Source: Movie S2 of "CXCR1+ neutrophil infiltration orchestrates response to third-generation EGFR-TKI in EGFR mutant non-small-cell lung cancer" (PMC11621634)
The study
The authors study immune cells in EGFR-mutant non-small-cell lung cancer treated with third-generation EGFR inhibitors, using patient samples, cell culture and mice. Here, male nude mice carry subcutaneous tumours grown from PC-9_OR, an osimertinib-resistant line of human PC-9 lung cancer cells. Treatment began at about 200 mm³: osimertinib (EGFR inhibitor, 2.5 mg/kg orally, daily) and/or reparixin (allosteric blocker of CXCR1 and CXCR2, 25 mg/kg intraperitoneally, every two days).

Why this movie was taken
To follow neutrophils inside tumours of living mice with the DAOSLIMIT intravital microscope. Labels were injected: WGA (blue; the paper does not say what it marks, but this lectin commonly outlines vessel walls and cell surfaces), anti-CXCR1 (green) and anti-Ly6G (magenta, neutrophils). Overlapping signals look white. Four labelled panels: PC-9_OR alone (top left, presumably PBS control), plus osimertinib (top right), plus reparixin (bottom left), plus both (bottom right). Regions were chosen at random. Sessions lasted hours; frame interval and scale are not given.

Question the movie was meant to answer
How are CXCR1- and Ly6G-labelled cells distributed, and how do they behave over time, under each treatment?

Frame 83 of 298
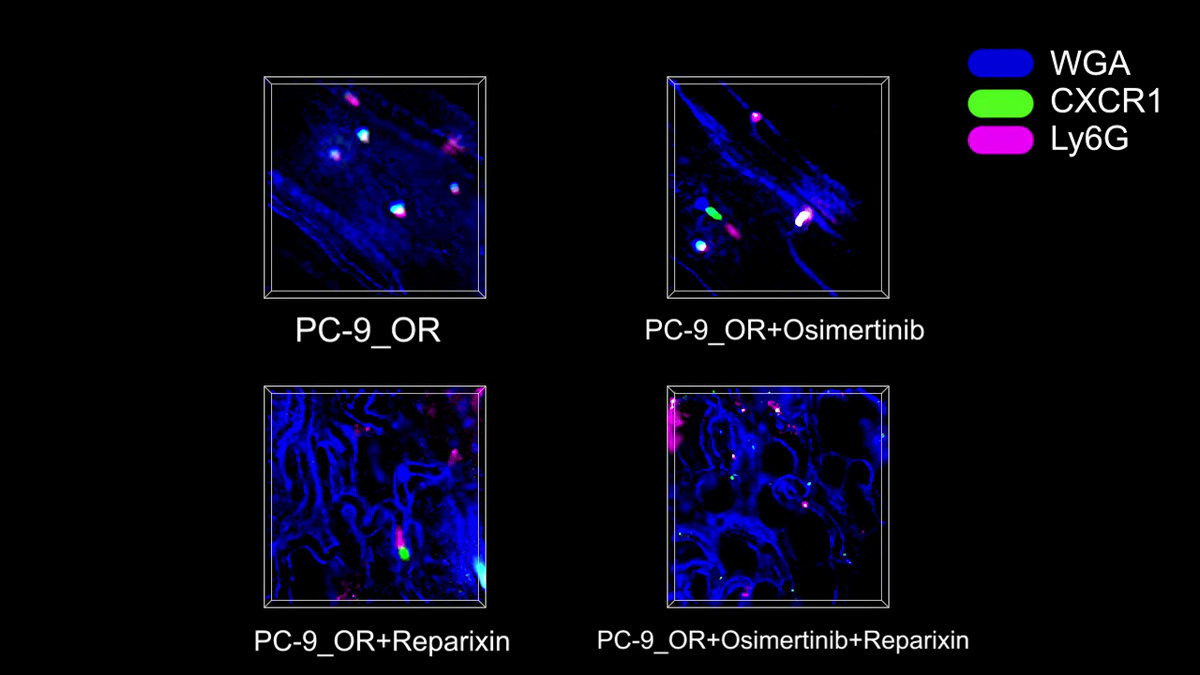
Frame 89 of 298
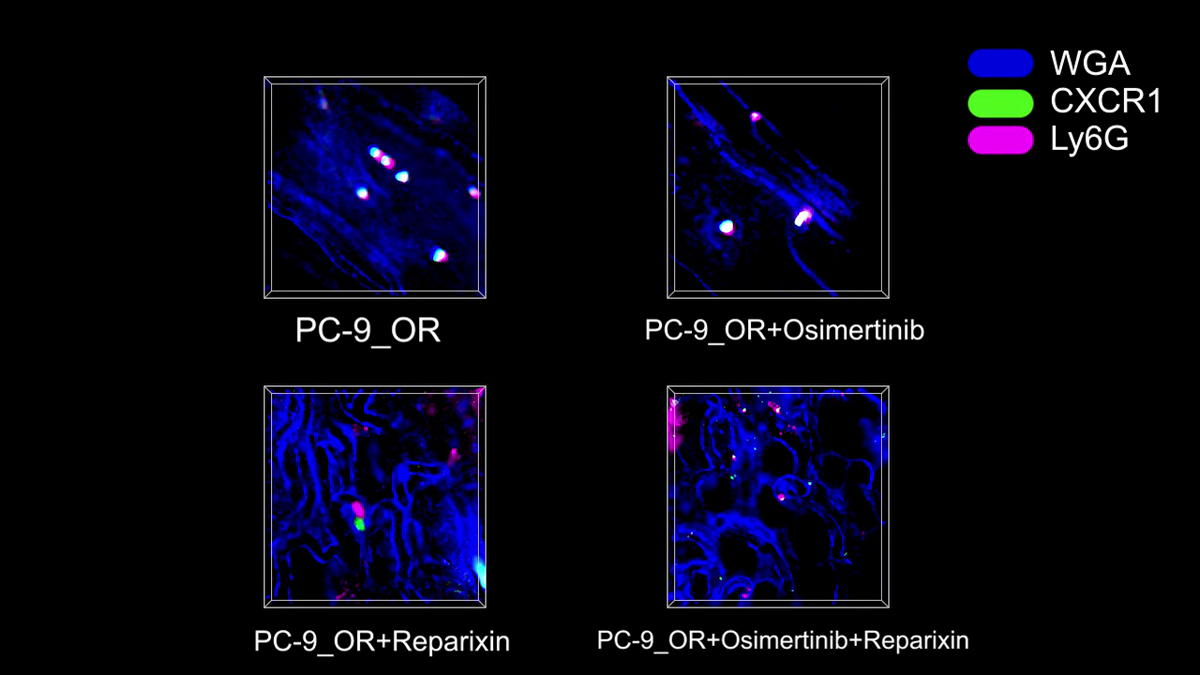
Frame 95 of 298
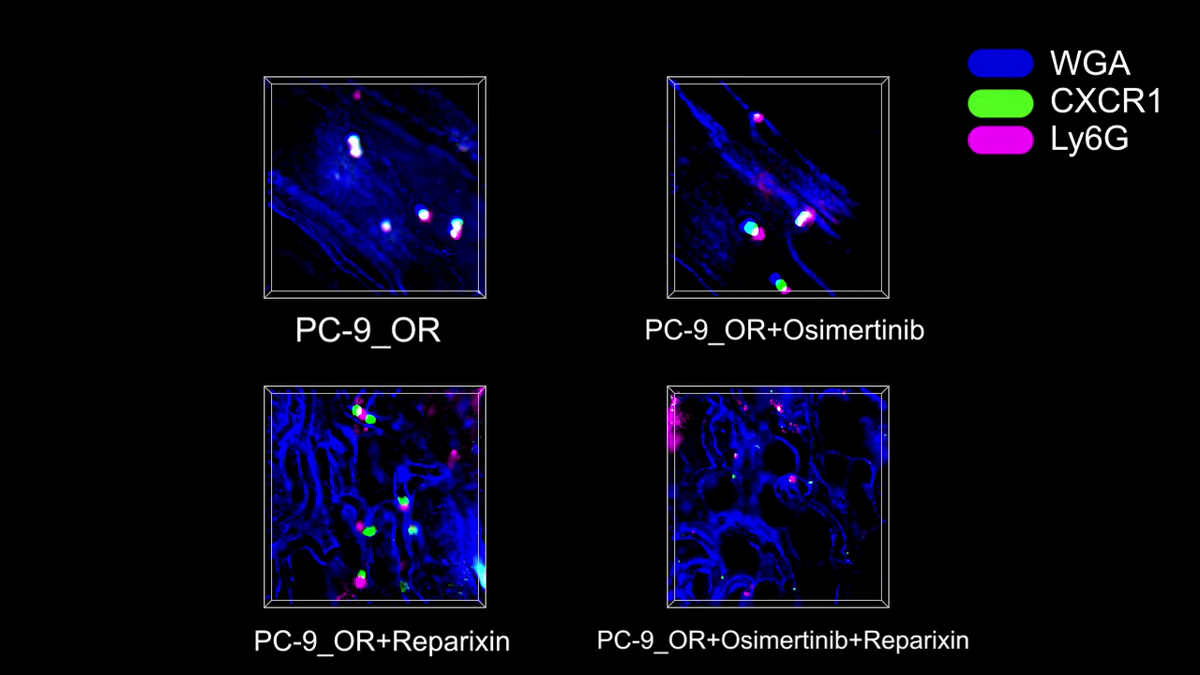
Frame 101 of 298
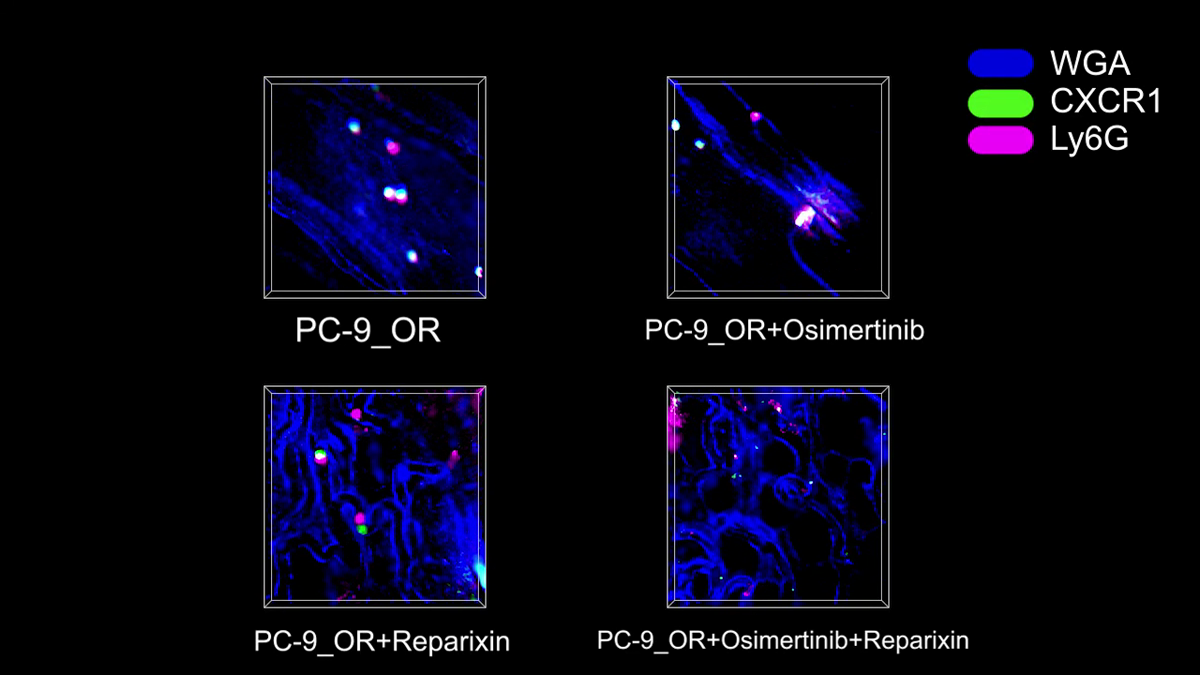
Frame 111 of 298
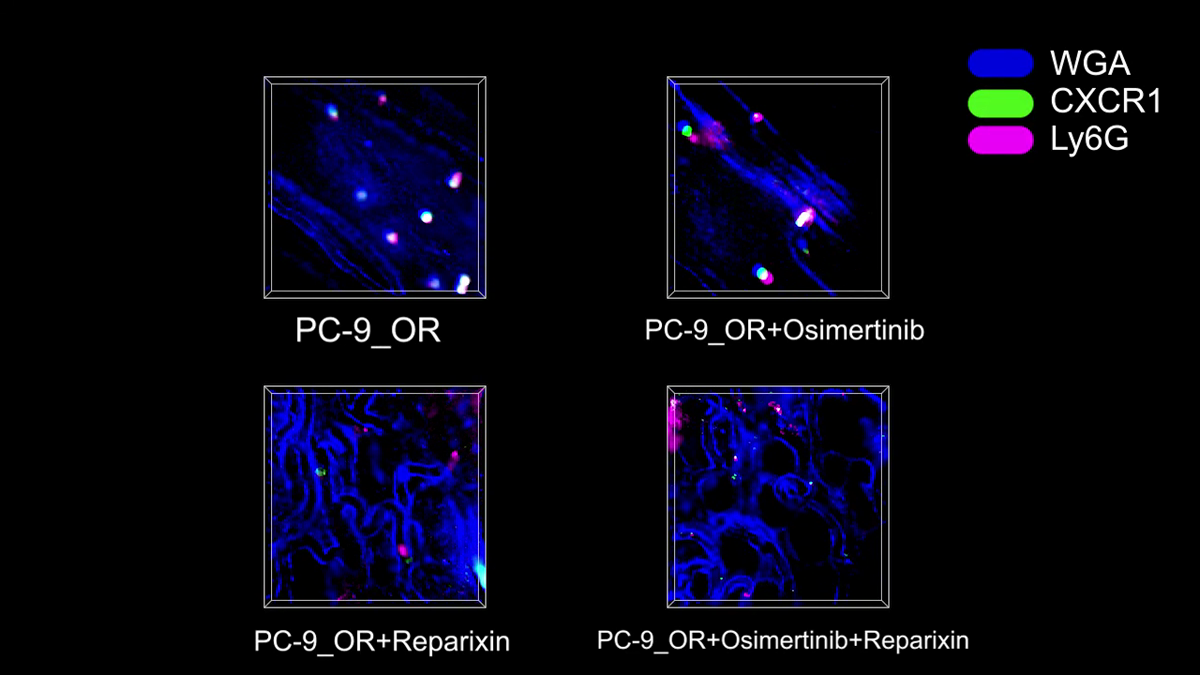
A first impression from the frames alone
Two speed classes side by side: a fast cell smeared across channels near a compact slow cell, so the slow cells may be rolling. Seen: at 83-85 WGA, CXCR1 and Ly6G lie as three separate bodies in a row along the strand direction, the last two elongated, while a nearby double-labelled cell keeps its labels together. At 95 and 111 other bodies show intermediate separation in the same order. Known: freely flowing leukocytes move much faster than selectin-rolling ones in the same venule. Inference: the row is one cell in the free stream, and the compact majority may be rolling on the wall or moving in slow near-wall fluid. This would matter because rolling depends mainly on selectins, whereas CXCR1/2 signalling promotes arrest. Three separate single-label bodies remain possible.

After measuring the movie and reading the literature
One fast blood-borne cell beside a slower one
In one image of this tumour a white blood cell appears as three separate coloured bodies in a row, most simply because the colours were recorded in turn while it was carried fast by blood, but with only one such complete row the movie cannot show whether the slower cells around it are rolling on the vessel wall.

Neutrophils carried by blood may drift past a tumour or roll along its vessel walls; rolling depends mainly on selectins, while CXCR1/2 signalling promotes arrest (established knowledge). What would separate the two here, namely channel timing, depth, a plasma tracer and selectin blockade, is absent, and the one available test for two speed classes came out against them.

The observation itself is real but single. One image, frames 83-88, holds one row of WGA, CXCR1 and Ly6G bodies along the flow axis, the last two stretched, beside a compact cell. It is 1 of 86 paired cells. Paired labels elsewhere follow the same order: Ly6G is downstream of CXCR1 in 75 of 87 pairs, WGA upstream in 88 of 97, with no direction assumed in pairing. One fast cell, its labels recorded in turn, explains this best. That the bodies are one cell and that the channels are sequential is inferred.

Several results cut against a tidy version. A second stretched body, at frame 257, has no Ly6G partner. A similar row in Movie S1 has a long first step and short second, the reverse of frame 83, so constant speed with fixed lags fails for at least one. Twelve pairs are reversed, some with tissue shift. In linked cells, label offset does not predict displacement between images (rho 0.07). Offset is thus a rough sign of motion, not a speedometer.

The other cells form one continuous peak, median 3.1 px. Their offsets vary together within an image (ICC 0.70; 0.49 after tissue correction in the first 28 images), as bulk flow changing with time would give. Pairs displaced 60-90 px downstream between successive images number 25, against about 6 by chance, and involve 24 of 97 cells. Some compact cells are therefore travelling, not arrested; the rest are untested.

Rolling gains slight support from a shared central lane of the two stretched bodies and from the gap to the fast cell, but the lane is post hoc, n=2. Slow cells occupy the full projected width and show no cross-stream trend, so slow flow with an overlapping faster vessel fits at least as well.

The source paper reports vascular infiltration, not speed or rolling; Fig. 6i shows coloured fringes and Figs S14-S15 add nothing on motion. A neutrophil swept by blood and distorted by this microscope family is already published (PMC10172145). What remains is practical: separated colours in these movies should not be counted as separate cells without checking for flow.

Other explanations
For the slow majority (cause untested):
1. Ordinary slow flow, with the fast cell in an overlapping vessel or faster layer: about 55%. For: one continuous peak, variation shared within images, no dependence on cross-stream position (rho 0.13, p=0.24; with distance from midline rho 0.01). Against: a whole-field surge is excluded by the compact neighbour in image 83.
2. Rolling or near-wall slow stream beside a free stream: about 25%. For: the two elongated bodies (n=2, post hoc) share a lane at 70-73 px, near the middle of the range 27-111, where 7% of slow cells lie; a well-mixed parabolic stream reaching 26 px would not leave 85 of 86 cells below 10 px (assumes one lumen, no pulsation). Against: slow cells fill the whole projected width and show no second peak; no wall position measured.
For the row:
3. Three single-labelled cells in a line: about 10%. For: 257 lacks Ly6G; WGA-only bodies exist. Against: alignment, order counts, intermediate separations, S1 row.
4. Tissue motion or misregistration: rejected for the row (static shift sd 0.7 px against 26 px; neighbour compact), accepted as part of the small and negative offsets.
5. Scanning light-field reconstruction artefact: may shape the stretched, ribbed bodies; does not explain ordered separation of labels. Untested.

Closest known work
Nearest, opened by passages: PMC10172145. Scanning light-field microscopy takes 9 camera frames per volume and gives motion artefacts in fast samples; a neutrophil washed away by blood over about 100 um in 1.33 s shows severe artefacts; cells in vessels are said to have a large variety of velocities. Same: fast flowing neutrophil distorted by this microscope family. Differs: mouse liver. Left as new: only the label-separated rendering in these tumour movies, a technical point.
Opened by passages: PMC11994454, Ly6G and WGA in mouse liver, migrating neutrophils; no rolling versus free-flow comparison in passages read. PMC5770890, reparixin reduces neutrophil influx and displacement in injured liver; tissue crawling, different time scale.
Not opened: PMC3919751 and PMC5098908, leukocyte rolling or slow rolling by intravital microscopy in other settings; PMC6985699, sequential three-colour excitation.

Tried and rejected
Two-peak test: no second peak beyond one cell. Cross-stream profile: none. Inter-image displacement against label offset in linked cells: no correlation (rho 0.07, p=0.70, 34 links), which goes against using offset as a calibrated speed; links used a hand-set window and only 6 came from multi-cell matches. Displacement against cross-stream position: rho -0.06, p=0.72. Negative offsets as flow reversal: not needed for the first 28 images after tissue correction; untested for later ones. First pairing mixed in strand signal and was replaced by a check, whose window favoured downstream pairs; the order claim was therefore redone without direction prior. Reparixin panel has larger separations in both directions (median 9.4 px), but its narrow vessels are not comparable, so no treatment claim is made. The earlier wording that many compact cells travel is narrowed to 24 of 97 cells, chance included.

